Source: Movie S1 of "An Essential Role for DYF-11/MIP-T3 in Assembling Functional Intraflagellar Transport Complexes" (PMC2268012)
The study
The authors examine DYF-11, the C. elegans ortholog of human MIP-T3, a microtubule-binding protein whose cellular function was unknown. They test whether it has a role in cilia, using worm mutants and GFP fusions, mammalian cells and zebrafish.

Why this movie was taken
To follow DYF-11::GFP in living worms. The full dyf-11 gene with its own promoter is fused to GFP, so brightness reports where the tagged protein is. The view is a single grayscale panel of amphid (head) sensory cilia in an immobilised worm. In C. elegans, these cilia have a transition zone (basal body equivalent) at the base, then a middle and a distal segment. The background is probably wild type (N2); the caption does not say. The caption gives 4 frames per second (methods: 4.24 for the N2 strain), so 154 frames would be about 38 s if none were dropped. The methods describe brief photobleaching before imaging; whether it applies here is not certain. No clock, labels or scale bar are visible.

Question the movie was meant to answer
How does the DYF-11::GFP signal in the amphid cilia behave over time, does it stay in place or change position, and if so where and in which direction?

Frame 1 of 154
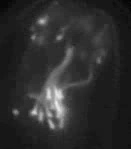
Each amphid is a paired head sense organ in which neurons send dendrites to the nose and end in cilia, many bundled in a channel open to the outside. A cilium cannot make its own protein, so intraflagellar transport (IFT) supplies it. In other work on these cilia, kinesin-II and OSM-3 together carry IFT particles through the middle segment at about 0.7 µm/s, OSM-3 alone continues along the distal segment at about 1.3 µm/s, and dynein returns them. DYF-11 binds microtubules in its mammalian form, so it could sit fixed on the axoneme, diffuse, or ride IFT; those alternatives are what the movie can separate.

At the start, DYF-11::GFP is inside the cilia and most concentrated at their bases. The neurons hold it in a fan of short bright rods and spots, probably transition zones and adjoining dendrite endings, from which weaker signal follows the converging, curved bundle toward the nose tip. The staggered bright pieces suggest that the bases lie at different depths along the bundle. Thin side processes and isolated spots probably belong to other ciliated endings. The basal pool fits a loading site for transport, but one frame cannot show movement or direction, and overlapping cilia prevent exact segment assignment.

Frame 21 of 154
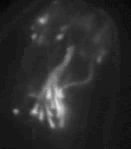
DYF-11 is being carried along the cilia toward the nose. Over these roughly 5 s, a patch of DYF-11::GFP a few percent brighter than its surroundings starts just ahead of the rod in the middle of the fan and crosses most of the bundle in about 3 s; near the end a second patch leaves the same place along the same track. In the outermost cilium, another patch runs from near the base into the bundle. Steady one-way travel along curved cilia is what kinesin-driven IFT would give. Diffusion would spread both ways, and refocusing would brighten a whole stretch together. The motors are not labelled, so their role is inferred.

The neurons keep the basal pools loaded and in place meanwhile, so departing protein is replaced, or each load is a small share of the pool.

In the central cilium, the two bright pieces stay separated by a slightly dimmer stretch whose changes are within noise. They could be one unevenly loaded cilium or two bases at different depths.

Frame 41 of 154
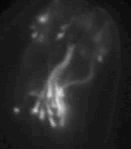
The second load of DYF-11 now travels the length of the bundle, the clearest transport event so far. Over about 2.5 s, its bright patch passes round the curve of the bundle and reaches the nose end, moving continuously in one direction. It moves roughly twice as fast here as it did just ahead of the rod. In other work, IFT cargo moves at about 0.75 µm/s in the middle segment and 1.2 µm/s in the distal segment, where OSM-3 works alone (PMC3112216). DYF-11 has therefore probably passed from middle to distal segments on IFT, although the segment border is unmarked and the tilt of a cilium also alters apparent speed.

In the outermost cilium, a load likewise leaves the base region and enters the bundle, and another starts out near the end. The neurons keep the basal pools bright as loads depart, so supply continues. The central cilium's two pieces remain separated by a weak dip, without visible traffic across it.

The whole head shifts slightly, moving all the endings together, so that is not transport.

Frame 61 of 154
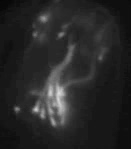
The outermost cilium keeps sending DYF-11 toward the nose. Two loads enter the bundle from it during these 5 s, about 2 to 3 s apart, and each moves steadily away from the base. With the earlier ones, this gives a resolvable load every few seconds, as expected of successive IFT trains rather than a single pulse.

In the shared bundle the traffic is harder to read. One bright patch advances toward the nose about halfway through, but overall the fluctuations there show no dominant direction in this interval, and one faint streak seems to run back toward the bases. Overlapping cilia, crossing traffic or dynein-driven return could each cause this; a single weak streak does not establish return transport.

The neurons maintain the basal pools, weaker bundle signal and side process in the same arrangement, with a slow shared dimming. The central cilium's two pieces are a little more separated at the end, a change no larger than its noise.

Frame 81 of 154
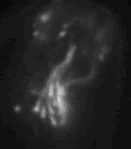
Several loads of DYF-11 follow one another toward the nose. Successive bright patches run along the bundle, and the short bright stretches at its nose end are these patches arriving: one passes early in the interval, and two more follow in the second half, each crossing the bundle within about 2 s. Several overlapping cilia contribute, so the spacing is not the train frequency of any one cilium.

The outermost cilium also sends out a load that reaches the bundle, then another. When a load occupies the thin stretch beyond the base, that cilium looks continuous; once it has passed, the stretch is dimmer again. Its brief continuity therefore records moving DYF-11.

The basal pools, isolated ending and endings near the nose have all dimmed gradually together since the start, by roughly 10 to 20%. Shared, steady dimming points to bleaching rather than export from one base, so the neurons appear to keep the loading pools supplied.

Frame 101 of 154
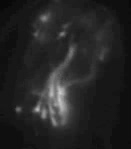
DYF-11 continues to move from the bases toward the nose after about 25 s. Early on, loads that had already left the outermost cilium pass into the bundle. Later, a patch travels to the nose end of the bundle, and another advances from just ahead of the rod in the middle of the fan by the end. The reaching and shortening of signal ahead of that rod is thus partly loads leaving it one after another along the same track. That fits repeated loading of IFT trains at the ciliary base.

Motion away from the bases remains stronger than any motion back. Dynein must return the carriers in IFT, but returning DYF-11 may be dimmer or hidden by outgoing traffic, so its absence here is not evidence against recycling.

The neurons keep the basal pools bright as loads depart. The central cilium's weak dip persists within noise, so it still could be one cilium or two overlapping bases.

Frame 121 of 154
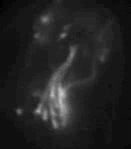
The cilia still carry DYF-11 noseward after about 30 s. Early in the interval, a bright patch moves along the bundle toward its nose end in about 1 to 2 s. Later, a load in the outermost cilium passes from the thin stretch beyond its base into the bundle, its bright patch advancing over about 1.5 s. That cilium's thin stretch is no emptier at the end than at the start, so its softer look does not mean the protein was withdrawn.

The variable signal ahead of the rod in the middle of the fan again accompanies outward traffic. No base visibly empties, although loads have been leaving for half a minute. The lasting pools therefore point to continual replacement, a large reserve, or both.

The central cilium's dip is slightly deeper at the end, within noise. The whole head shifts slightly tailward, carrying bases and nose endings together; that is the worm moving, while the loads move the opposite way within it.

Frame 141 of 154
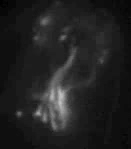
The outermost cilium shows a load of DYF-11 leaving and the stretch emptying behind it, after about 35 s. In the second half of the interval, a bright patch moves from beyond the base into the bundle over about 2 s. The thin stretch behind it then falls to its dimmest level so far, leaving a short taper at the loaded base. The dark gap is therefore best read as the space after a departing IFT load, rather than signal retreating to the base. A slight focus change could deepen it.

In the bundle, noseward movement is weaker than before, though a patch does enter it from the middle of the fan near the end. Bleaching lowers contrast, and traffic in overlapping cilia can blur together, so this need not mean that transport slowed.

The central cilium's dip is shallow now. The side process finishes fainter as the head drifts further tailward; focus and bleaching are more likely causes than DYF-11 being withdrawn.

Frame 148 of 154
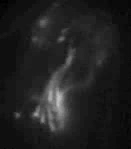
A new load of DYF-11 leaves the outermost cilium's base in these roughly 1.7 s. The brighter signal moves from beside the base toward the dim stretch, and that stretch begins to refill. The advance is slow and steady, like earlier loads near their bases, and much faster than the head's drift over the same time.

In the shared bundle, the load that came from the middle of the fan continues noseward and leaves a dimmer length behind it. A short brighter stretch stands near the nose end by the close. It may be arriving DYF-11 from several overlapping cilia, but its own motion is too slight here to give a direction.

The neurons still hold the basal pools, none of which empties. The far ending of the side process fades while the whole head drifts further tailward, which suggests refocusing rather than withdrawal of protein. Departure with pools intact fits replenishment, a large reserve, or both.

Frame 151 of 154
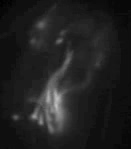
The outermost cilium's new load of DYF-11 crosses the dim stretch toward the bundle. Over about 0.7 s, the brighter signal moves a little farther from the base and spans the gap, while the base stays bright. It continues the path and pace of the preceding second, so this is transport away from the base, as IFT carriers entering a middle segment would produce. At the roughly 0.75 µm/s known from other work in middle segments (PMC3112216), a load would cover only about half a micrometre in this time, in keeping with the short step seen.

The head drifts faster tailward now, opposite to the load, and refocusing may add to how crisp the cilium looks. It would not by itself explain an advance that began before this faster drift.

Near the nose end of the bundle, the brighter stretch evens out without clear travel, so it adds no direction. The basal pools persist.

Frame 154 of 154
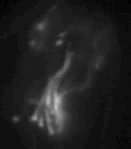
The outermost cilium delivers its DYF-11 load toward the bundle. Over the last 0.7 s, the brighter signal lies beyond the stretch that had been dim and continues noseward, leaving a continuous line behind it to the base. The bright base itself changes little, so the load is a small part of that pool or is promptly replaced. The head still drifts tailward, which sharpens or dims some endings but cannot carry protein noseward within one cilium.

Over the roughly 38 s, then, the neurons keep DYF-11 pooled at the bases and repeatedly send loads along the cilia toward the nose. This supports DYF-11 as cargo or a component of outward IFT, not a protein fixed on the axoneme. It does not show which motor carries it, nor how much of the basal pool is mobile. Return transport is not resolved; it may be too faint beneath the outgoing traffic of overlapping cilia.

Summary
Amphid neurons cannot make protein inside their cilia, so intraflagellar transport (IFT) must supply them from the base. Throughout the roughly 38 s, the neurons kept DYF-11::GFP concentrated in bright basal pools, probably transition zones and adjoining dendrite endings, and repeatedly sent small loads of it toward the nose. Each load was a patch only several percent brighter than its surroundings. The clearest started ahead of the rod in the middle of the fan, crossed the bundle and reached its nose end by about 8 s, taking about 4 s in all. In the outermost cilium, resolvable loads followed one another every few seconds in the first half. Its thin stretch filled and emptied as loads passed, most clearly at about 33 s, and a new load crossed it in the last 2 to 3 s.

No pool visibly emptied, so departing protein was replaced, drawn from a large reserve, or both. Bases and separate nose endings dimmed gradually by about 20 to 35%, mostly through bleaching, with focus also changing as the head drifted. The central cilium's two pieces kept a weak dip between them, and its changes were within noise.

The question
The movie answers the main part. DYF-11::GFP holds an overall pattern, strongest at the bases, but within it protein changes position: it moves along the cilia from base toward nose. A patch can be followed along the bundle in frames 23 to 33, and others between 61 and 77 and between 103 and 109. In the outermost cilium, loads advance at 113 to 119 and 143 to 154. Noseward motion outweighed backward motion along the outermost cilium and the bundle over the whole movie, although the bundle gave no clear direction at about 10 to 15 s and only weak movement at about 30 to 33 s. Paths lying beside the cilia showed no comparable motion, and the drift of the head was slower or in another direction.

This supports outward IFT as the carrier. Motors were not labelled, so which kinesin acts is inferred. Return transport was not resolved, and faint returning protein could have been missed.

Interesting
Loads moved about twice as fast in the bundle as just beyond the bases. Other work finds about 0.75 µm/s in middle segments and 1.2 µm/s in distal segments (PMC3112216), so DYF-11 may continue from the shared kinesin-II and OSM-3 zone into the zone of OSM-3 alone. Confidence is moderate for the speed-up and low for the segment border, because tilt and overlap also change apparent speed. Segment markers, and osm-3 mutants lacking distal segments, would test it. If the spread of bases in the fan equals the 3.3 µm between the outermost transition zones measured by electron microscopy (PMC3965213), the speeds would be very roughly 0.6 to 0.9 µm/s near the bases and 1.4 to 1.9 µm/s in the bundle. That scale is a guess; a calibrated image would settle it.

The bases stay loaded through many departures. Bleaching one base and measuring recovery would show how much of the pool exchanges.

A side process leaves the fan and bends toward the nose, and separate endings also contain DYF-11::GFP, without resolvable traffic. DYF-11 probably serves ciliated neurons beyond those in the main bundle, perhaps including wing-shaped amphid cilia. Confidence is moderate for several cell types and low for their identity; cell-specific markers would settle it.

